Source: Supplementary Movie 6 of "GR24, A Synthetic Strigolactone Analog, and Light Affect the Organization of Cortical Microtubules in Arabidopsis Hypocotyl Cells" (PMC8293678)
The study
The authors grow Arabidopsis seedlings, wild type (Col-0) or the strigolactone-insensitive mutant max2-1, in light/dark cycles or in constant darkness, with or without the synthetic strigolactone GR24 or the strigolactone biosynthesis inhibitor TIS108. They examine hypocotyl growth and the cortical microtubules of hypocotyl epidermal cells.

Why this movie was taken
It is one of a set of time series used to measure microtubule dynamics in each genotype and treatment. It shows the hypocotyl epidermis of a dark-grown max2-1 seedling grown on 3 µM GR24; imaging was done in the middle part of 4-day-old hypocotyls. Green is GFP-MBD, which binds along microtubules. Single panel, structured illumination microscopy. The printed clock runs from 0 to 476 s; with 26 frames that is about 19 s per frame if evenly spaced, although the paper gives an acquisition rate of about 0.4 frames per second. Scale bar 10 µm.

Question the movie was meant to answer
How do individual or bundled cortical microtubules behave over time in max2-1 cells treated with 3 µM GR24, and does this differ from mock-treated max2-1 cells?

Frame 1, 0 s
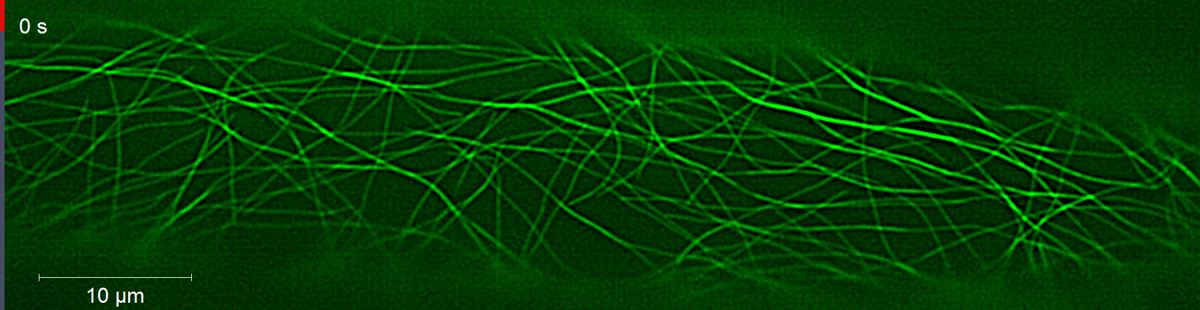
Just beneath the plasma membrane of this elongated hypocotyl epidermal cell lies its cortical microtubule array, marked along its length by GFP-MBD. In plant cells generally, these microtubules grow and shrink mainly at their plus ends, are often nucleated on existing microtubules, are bundled by MAP65-type crosslinkers and are severed by katanin, often at crossovers. The array guides cellulose synthases, so its order and turnover influence how the wall yields and the cell elongates.

MAX2 is the F-box protein through which strigolactone and the related karrikin (KAI2) signals trigger repressor degradation. If GR24 alters microtubules only through MAX2, this mutant should behave like its mock control; a difference would suggest another route. This cell alone cannot decide that.

At the start the array is dense and net-like, with many bundles running roughly lengthwise or obliquely and thinner microtubules crossing them at varied angles. The strongest tracks are probably bundles, since several aligned polymers bind more GFP-MBD. In the close-up, one strong track continues as a much fainter one, as expected where some bundle members end, while bright crossovers probably reflect summed signal. Dynamics cannot yet be judged, and GFP-MBD can itself somewhat stabilise or bundle microtubules.

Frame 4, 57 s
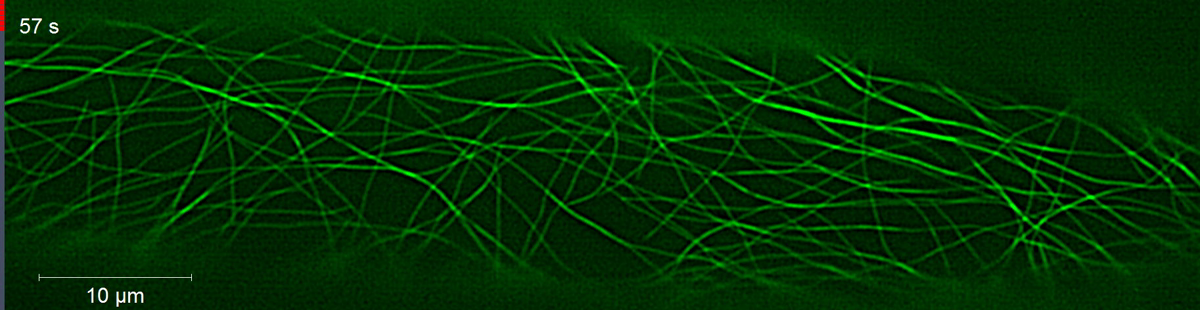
The array is already turning over its individual microtubules while its stronger bundled tracks stay in place. In the middle of the cell, a thin microtubule running beyond a bright crossover loses about 5 µm by 19 s, fast enough for plus-end catastrophe and depolymerisation. A new end then advances along nearly the same path at roughly 5 µm/min, which could be rescue of that polymer or growth of another along its track. Just above, another end elongates more slowly through the interval, about 2–3 µm in total, and passes an oblique track without visibly stopping or turning.

Bundles are changing membership too: one strong track thins by 38 s, and a segment of another fades by 57 s but leaves a faint remnant. That local loss fits depolymerisation of some members while others survive, better than bleaching, because neighbouring bundles stay bright. Katanin severing is possible, but no cut is resolved. MAX2 loss plus GR24 therefore leaves microtubules dynamic here; without the mock cell, no treatment effect can be judged.

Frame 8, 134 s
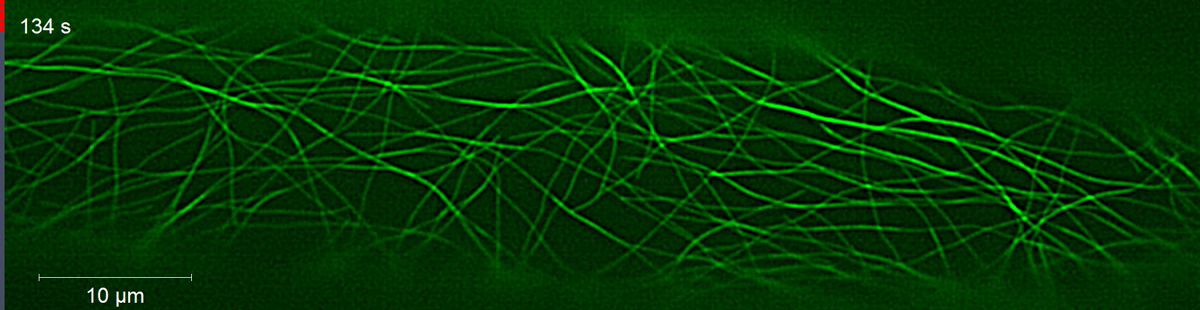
Individual microtubules keep disassembling while the main bundles hold their paths, and one now switches back to growth. Toward one end of the imaged region, a thin oblique microtubule loses about 4 µm by 76 s and roughly 3 µm more by 95 s. Ten micrometres per minute or more fits plus-end catastrophe. Its end then reverses, regaining about 1 µm along the same line by 115 s and reaching the crossover with a steep microtubule, where it advances little by 134 s. Regrowth of the same polymer means rescue, followed by slow growth or a pause. A shorter neighbour recedes only about 1 µm, compatible with slow minus-end loss, though its polarity is unknown.

A strong oblique track also breaks up where it crosses a lengthwise bundle: the bright junction opens into a gap at 76 s, as one arm dims, and the other arm dims by 95 s, while the crossed bundle persists. Katanin severing at the crossover is a plausible cause, but a member depolymerising through the junction would look similar at this sampling. The second arm partly brightens again toward the junction by 134 s, so some polymer is being replaced there.

Elsewhere a mid-cell track brightens by 115 s and stays bright, probably through added polymer, so loss is not array-wide.

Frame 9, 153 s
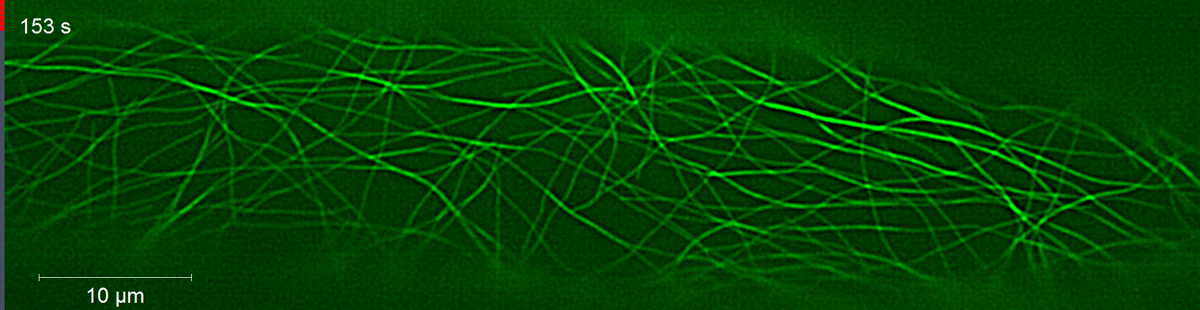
The oblique microtubule rescued in the last interval resumes growth, while polymer is lost elsewhere. In the close-up, its thin end reaches roughly 1 µm beyond the crossover with the steep microtubule by 153 s, continuing the line it followed before it shrank. It is therefore most simply the regrowth of a surviving polymer, rather than a new microtubule nucleated at the junction. Gained within 19 s, this implies about 3–4 µm/min, compatible with plus-end growth.

The nearby free ends move little, consistent with paused plus ends or slow minus ends. Toward the tapering side, however, a thin oblique microtubule about 4 µm long disappears completely, at 12 µm/min or faster, as expected after catastrophe. A stretch of 2–3 µm of one of the strongest bundles near the cell edge also falls to roughly half its signal while its path stays continuous, so a member has probably depolymerised inside it.

Bundles otherwise keep their paths and splayed junctions, suggesting that crosslinking outlasts the turnover of single members. The background also rises across the field, so a slight general fading of thin microtubules is not good evidence of depolymerisation.

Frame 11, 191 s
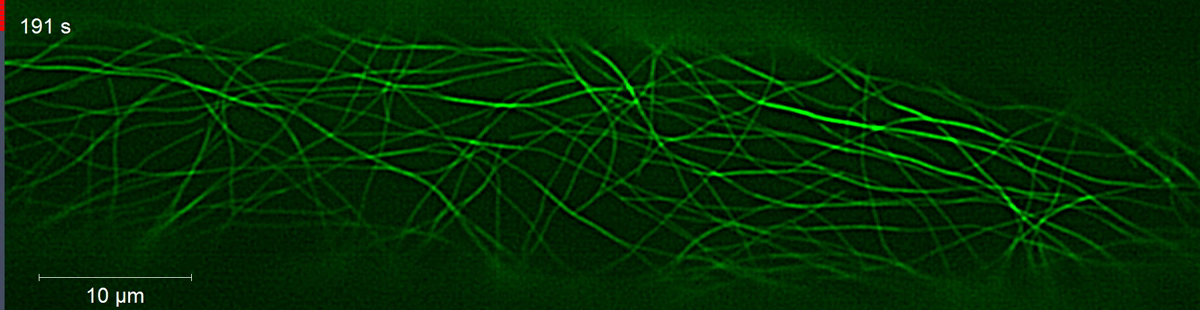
The rescued oblique microtubule keeps polymerising, so its rescue led to sustained plus-end growth. It lengthens by about 1 µm by 172 s and about 2–2.5 µm in total by 191 s, or roughly 3–4 µm/min. It holds its oblique course and now nears the strong lengthwise bundle. In plant cells, such a meeting can end in bundling at shallow angles, or in crossover or catastrophe at steeper ones; the outcome is not yet visible.

Nearby, a thin microtubule whose faint, curved end reaches past an oblique bundle at 172 s stops at that bundle by 191 s. Losing about 2 µm in 19 s fits plus-end catastrophe, though severing at the crossover is possible, and the segment was faint. A transverse end just below the lengthwise bundle stays put, so growing, shrinking and paused ends coexist within a few micrometres.

In the strong bundle near the cell edge that lost signal by 153 s, the bright-to-faint step moves about 1 µm farther along by 172 s, again halving the signal without breaking the track. That fits one member shortening inside the bundle while its partners hold the route. The array-wide dimming at 191 s accompanies a falling background and is not polymer loss.

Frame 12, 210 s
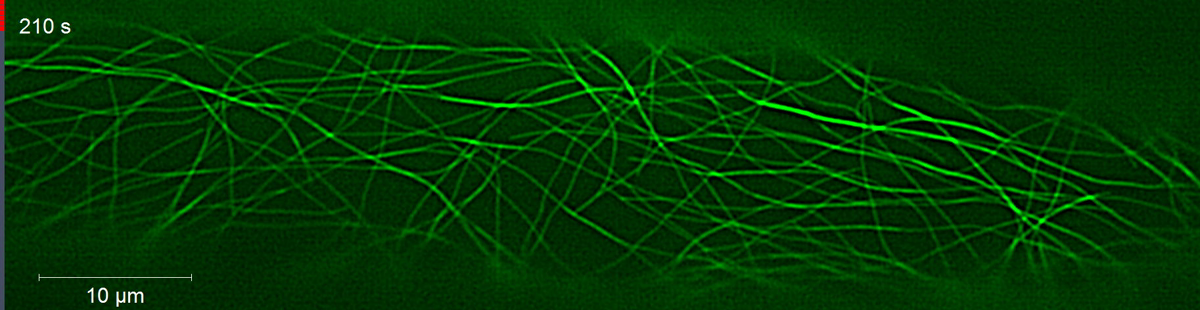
Growth is clear at several thin ends in the mid-cell region, while bundles elsewhere in the array lose members. A lengthwise microtubule that had stopped at an oblique one at 191 s now extends about 1 µm past it, without visibly turning or stopping at the crossover. That is roughly 3–4 µm/min, consistent with plus-end polymerisation. Another thin end advances by a similar distance across a strong oblique bundle, so these encounters end in crossing rather than immediate bundling or catastrophe.

A faint oblique segment, nearly 2 µm long, also appears across the neighbouring strong bundle near the cell edge. It could be branched nucleation there or a polymer growing in from elsewhere; 19 s sampling cannot separate them.

By contrast, two lengthwise bundles, one on either side of mid-cell, fall to about half their signal over 3–5 µm within this single interval, and both remain as thinner, continuous tracks. Neighbouring bundles stay bright, so bleaching is a poor explanation. Loss at roughly 10 µm/min or faster fits depolymerisation of some members after catastrophe, so polymer gain and loss are not synchronised across the array. New crossovers add potential katanin sites, but no severing is seen here.

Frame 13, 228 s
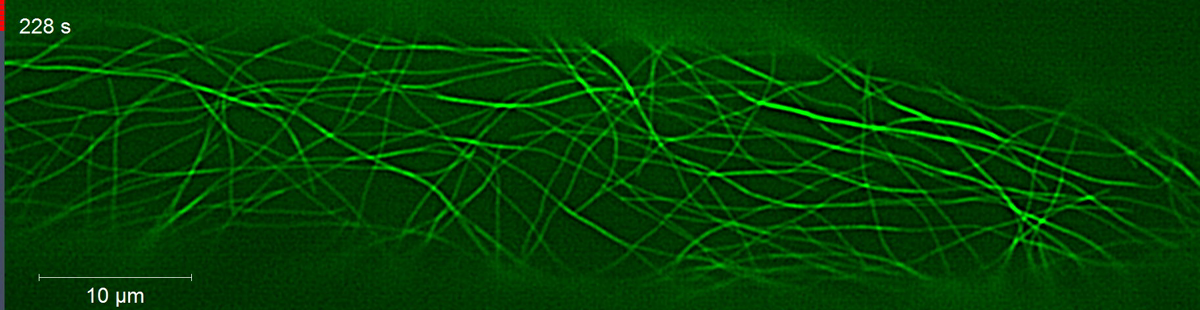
Individual polymers still switch between growth and shrinkage within a few micrometres of each other, while the bundles keep their routes. In the close-up, a thin oblique microtubule loses roughly 2 µm, about 7 µm/min, retreating back past a crossover. That fits plus-end depolymerisation after catastrophe, although severing at the crossover could have started it.

Just beside it, one thin end advances nearly 1 µm past a transverse microtubule, and another grows about 0.6 µm to reach a lengthwise bundle, together about 2–3 µm/min. The second end has not emerged beyond the bundle, so it may yet cross, stall or depolymerise.

A short link between two strong bundles also fades to a faint remnant while both bundles stay bright, suggesting that some of its polymer was lost. Near the cell edge, the hooked part of a thin microtubule disappears and a straighter transverse track becomes clear; this could be depolymerisation or a loosely attached segment relaxing.

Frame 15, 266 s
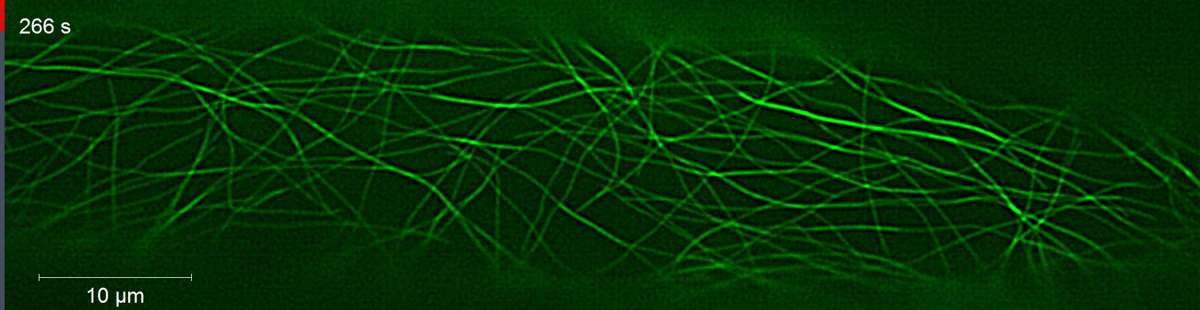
The array keeps exchanging polymer through a mix of growth, crossing and bundle thinning. In the close-up, a thin, nearly lengthwise microtubule whose end lay at a curved track at 228 s grows straight across it, gaining about 0.8 µm by 247 s. It gains a similar length by 266 s, reaching the next oblique track. This steady 2–3 µm/min suggests a growing plus end that the crossing neither stopped nor turned. A short stub beyond a strong oblique bundle also lengthens by about 1 µm and meets another oblique microtubule.

A faint link between two strong bundles weakens by 247 s and is gone by 266 s. The steep bundle it reached then dims, mainly in its upper part, while a strong lengthwise bundle nearby stays bright. Since general dimming would affect both, that bundle has probably lost members by depolymerisation, though movement slightly out of focus could contribute. The surviving polymer keeps its path, so route persistence here does not mean its members are stable.

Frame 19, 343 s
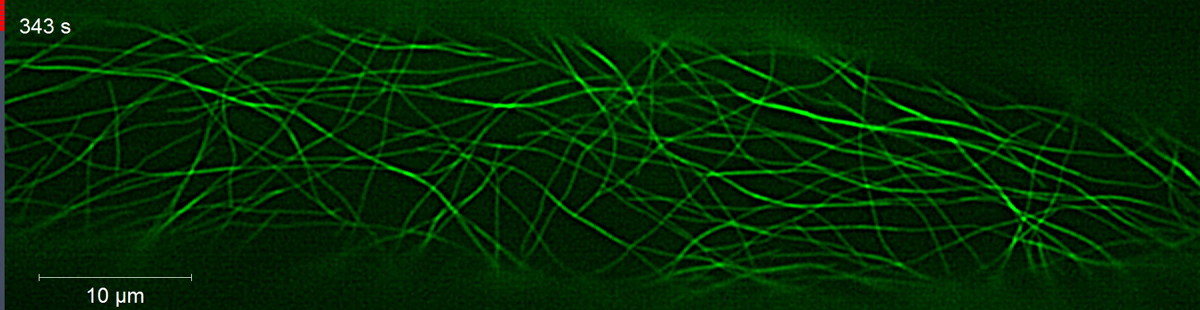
Catastrophe and rescue are both caught now, while growing ends meet different fates at bundles. Toward one end of the imaged region, a steep thin microtubule loses more than 5 µm by 285 s, at 16 µm/min or faster, which fits plus-end catastrophe. Its shortened end then regrows along the same line, gaining nearly 2 µm by 343 s at close to 2 µm/min. This is rescue without complete disassembly, so the surviving polymer keeps its old path.

In the close-up near the cell edge, a thin end grows steadily toward a strong oblique bundle, gaining roughly 1.5 µm and reaching it by 305 s. By 324 s the whole visible segment, over 2 µm, is gone. Slow growth followed by loss at 7 µm/min or more fits catastrophe after collision, though severing or an unrelated catastrophe is possible.

Between the lengthwise tracks, another end advances throughout, gaining about 3–4 µm in 77 s (near 3 µm/min), with no visible catastrophe. Growth across neighbours adds discordant polymers to the net, while collapse at bundles removes some of them. In wild-type Arabidopsis, crossing is far more common than catastrophe at such encounters (PMC4715342).

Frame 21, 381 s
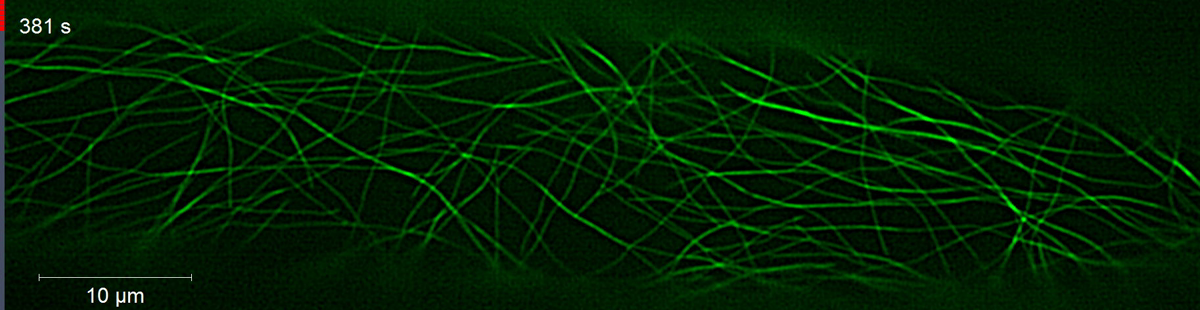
Rapid depolymerisation is trimming thin extensions back to bundles and crossovers, while the thick bundles keep their routes. In the close-up, the thin polymer that continued the strong lengthwise bundle past its tapered end loses nearly 3 µm by 361 s, about 9 µm/min or faster. What remains is a free bundle end that barely moves by 381 s. This fits catastrophe of a member that had outgrown its partners, with the remaining end belonging to other, paused or stable members. Severing followed by disassembly is also possible.

The oblique microtubule crossed by that extension is still continuous at 361 s, then by 381 s loses about 2 µm of its link to the upper bundle, leaving a free end. The two losses are therefore sequential, but nothing shows that one caused the other.

Toward one end of the imaged region, a steep thin microtubule also loses roughly 3 µm by 361 s, then stays short. That could be a pause or a rescue without visible regrowth. The later field-wide dimming is not polymer loss.

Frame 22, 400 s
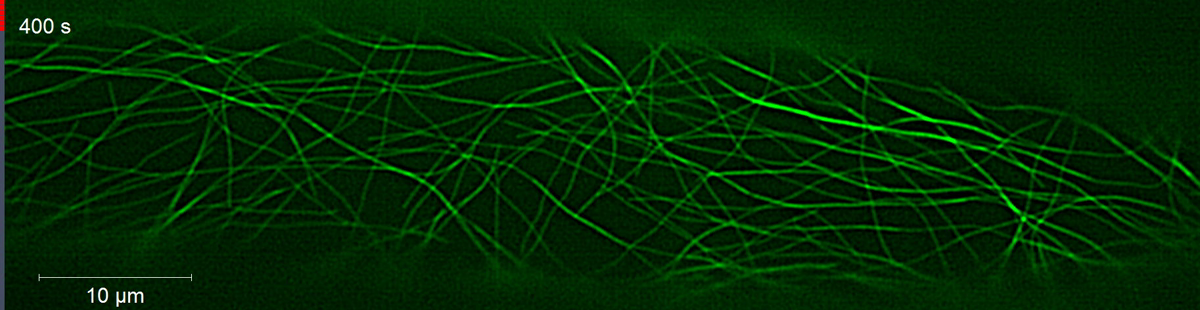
A bundle in the close-up loses part of its polymer, while a thin microtubule a few micrometres away keeps growing. At 381 s the nearly lengthwise track was bright up to its crossing with a steep microtubule and faint beyond, as if an extra member ended there. By 400 s the bright stretch, at least 4 µm long, has faded to less than half, matching the faint part, but the track remains continuous. Neighbouring bundles stay brighter, so the general loss of contrast does not explain it. Loss at about 12 µm/min or faster fits depolymerisation of one or more members after catastrophe, with severing a possible trigger, while the survivor preserves the route.

Below it, a thin oblique microtubule gains about 1 µm (3–4 µm/min) at one end, reaching a crossing microtubule, while its opposite end barely moves. This suggests a growing plus end and a nearly static minus end; the outcome of the encounter is not yet visible.

The tapered end of the strong lengthwise bundle, which had stalled by 381 s, regains about 1 µm close to its earlier course. Growth near 3 µm/min means that a plus end there is polymerising again, after rescue or a pause.

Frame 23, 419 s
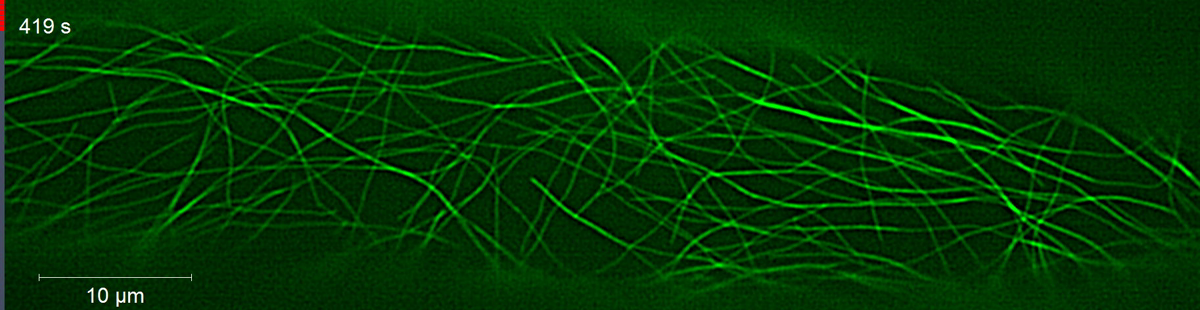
Partial bundle disassembly now reaches one of the strongest lengthwise bundles near one end of the imaged region. At 400 s it is bright along its whole length in the close-up. By 419 s about 3 µm of it, from its crossing with an oblique bundle inward, has dimmed to a thinner but continuous track, while the rest stays bright. Neighbouring tracks keep their brightness, so bleaching or defocus is a poor explanation. The bright-to-faint step probably marks the end of a member that depolymerised inside the bundle at about 10 µm/min, while its partners held the route. Severing at the oblique crossing could have created the shrinking end, but no cut is visible. Crosslinking therefore does not protect every bundle member from rapid loss.

On the tapering side of mid-cell, a branch leaving a strong bundle suddenly runs about 3 µm past its crossing with another microtubule, where nothing was visible at 400 s. About 9 µm/min is two to three times faster than the growing ends measured here, so plain polymerisation is an unlikely explanation. A growing member whose free end lifted off the cortex and settled along a new line is a plausible guess; a polymer already present but out of focus is another.

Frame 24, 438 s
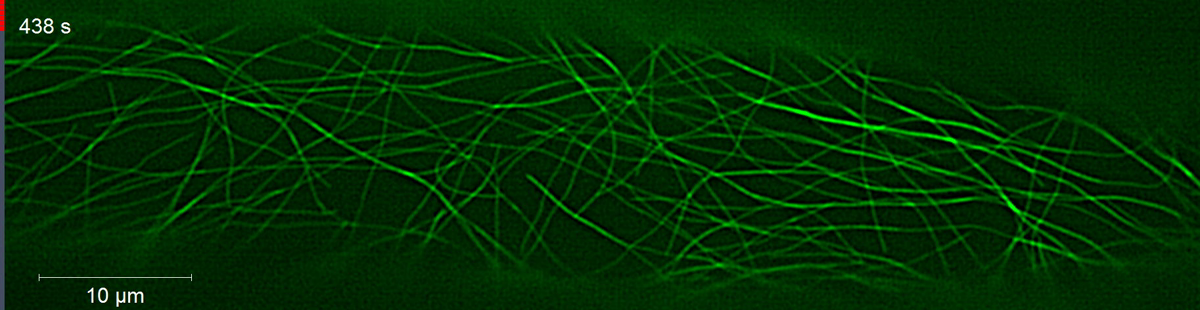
A curved microtubule appears at mid-cell faster than polymerisation would allow, suggesting that a loosely held polymer has swung across the cortex. At 419 s nothing is visible along its path; by 438 s a smooth arc about 5 µm long runs there, which would need growth above 15 µm/min. In the same interval, the end of a thin oblique microtubule that had been growing across the strong lengthwise bundle vanishes. Both lead back to about the same place and are similar in length, so the growing end probably detached, bent round and reattached. Detachment and swinging of growing ends has been seen in wild-type Arabidopsis (PMC4715342). Separate loss of one polymer and arrival of another from outside the focal plane is still possible.

Near the cell edge, two neighbouring polymers lengthen past crossovers in the ordinary way. A thin, nearly lengthwise microtubule that ended about where it met an oblique one at 419 s now reaches roughly 1 µm beyond, on the same line; about 3–4 µm/min fits plus-end polymerisation. The oblique microtubule it crosses also gains about 1.5 µm at its edgeward end, probably a second plus end growing in a different direction. New polymer is therefore still being added at discordant angles, which maintains the net-like order, while the thick bundles keep their routes and junctions.

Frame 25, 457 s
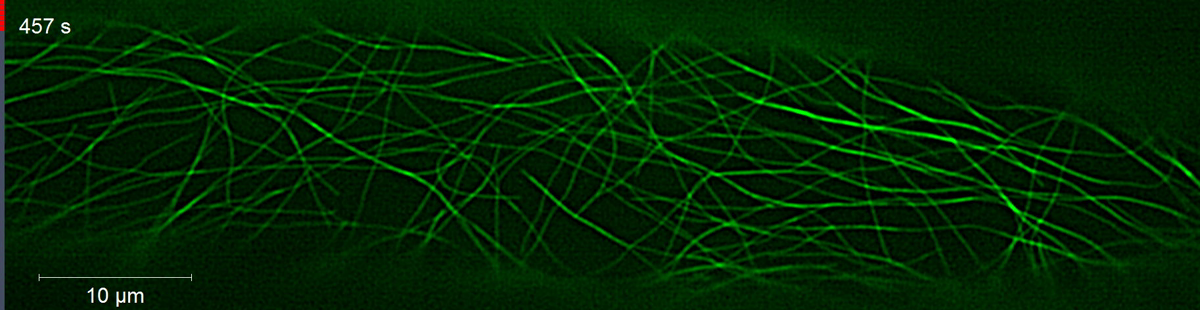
Depolymerisation and growth again run side by side within a few micrometres. In the close-up, a thin oblique microtubule that at 438 s reached across two steep ones loses about 2.3 µm from its free end by 457 s. It shrinks back past one crossover to the next, at 7 µm/min or faster, which fits plus-end catastrophe, though severing at a crossover remains possible. Beside it, a steep microtubule gains about 0.6 µm, roughly 2 µm/min, and just reaches a lengthwise bundle; whether it will cross, stall or collapse there is not yet visible.

Higher up, the oblique link joining two strong bundles fades over about 1.7 µm to a faint remnant, while its continuation beyond the second bundle stays bright. Loss of polymer confined to that link probably means a member depolymerised or was cut at the junction, leaving a thinner partner. The two neighbouring steep ends barely move and the thick bundles hold their routes.

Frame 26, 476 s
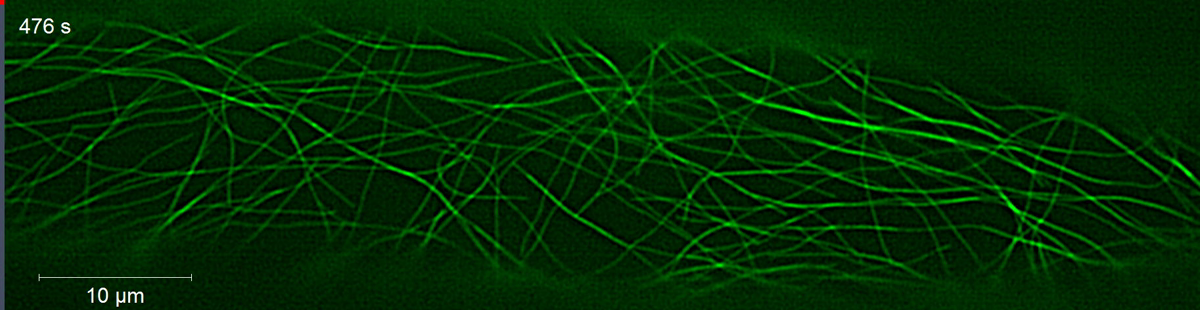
The strong lengthwise bundle loses a member, or members, that branched from it onto an oblique path. At 457 s this branch is bright from its bend out of the bundle. By 476 s nearly 4 µm has dimmed to a thin, straight track, while the parent bundle and the branch's far end stay bright, arguing against bleaching or defocus. Loss at about 12 µm/min or faster fits depolymerisation after catastrophe, perhaps triggered by severing at the junction. The remaining track lines up with a thin microtubule crossing the bundle, which probably shared the path.

A thin microtubule converging on a lower lengthwise bundle also loses about 2 µm, whereas a stub nearly 1 µm long appears beside a curved oblique microtubule, through branched nucleation or growth from elsewhere. Several bundle-member ends barely move.

Over the recording, this GR24-treated max2-1 array retains its main routes while individual polymers turn over; deciding whether GR24 changed those rates requires the mock cells.

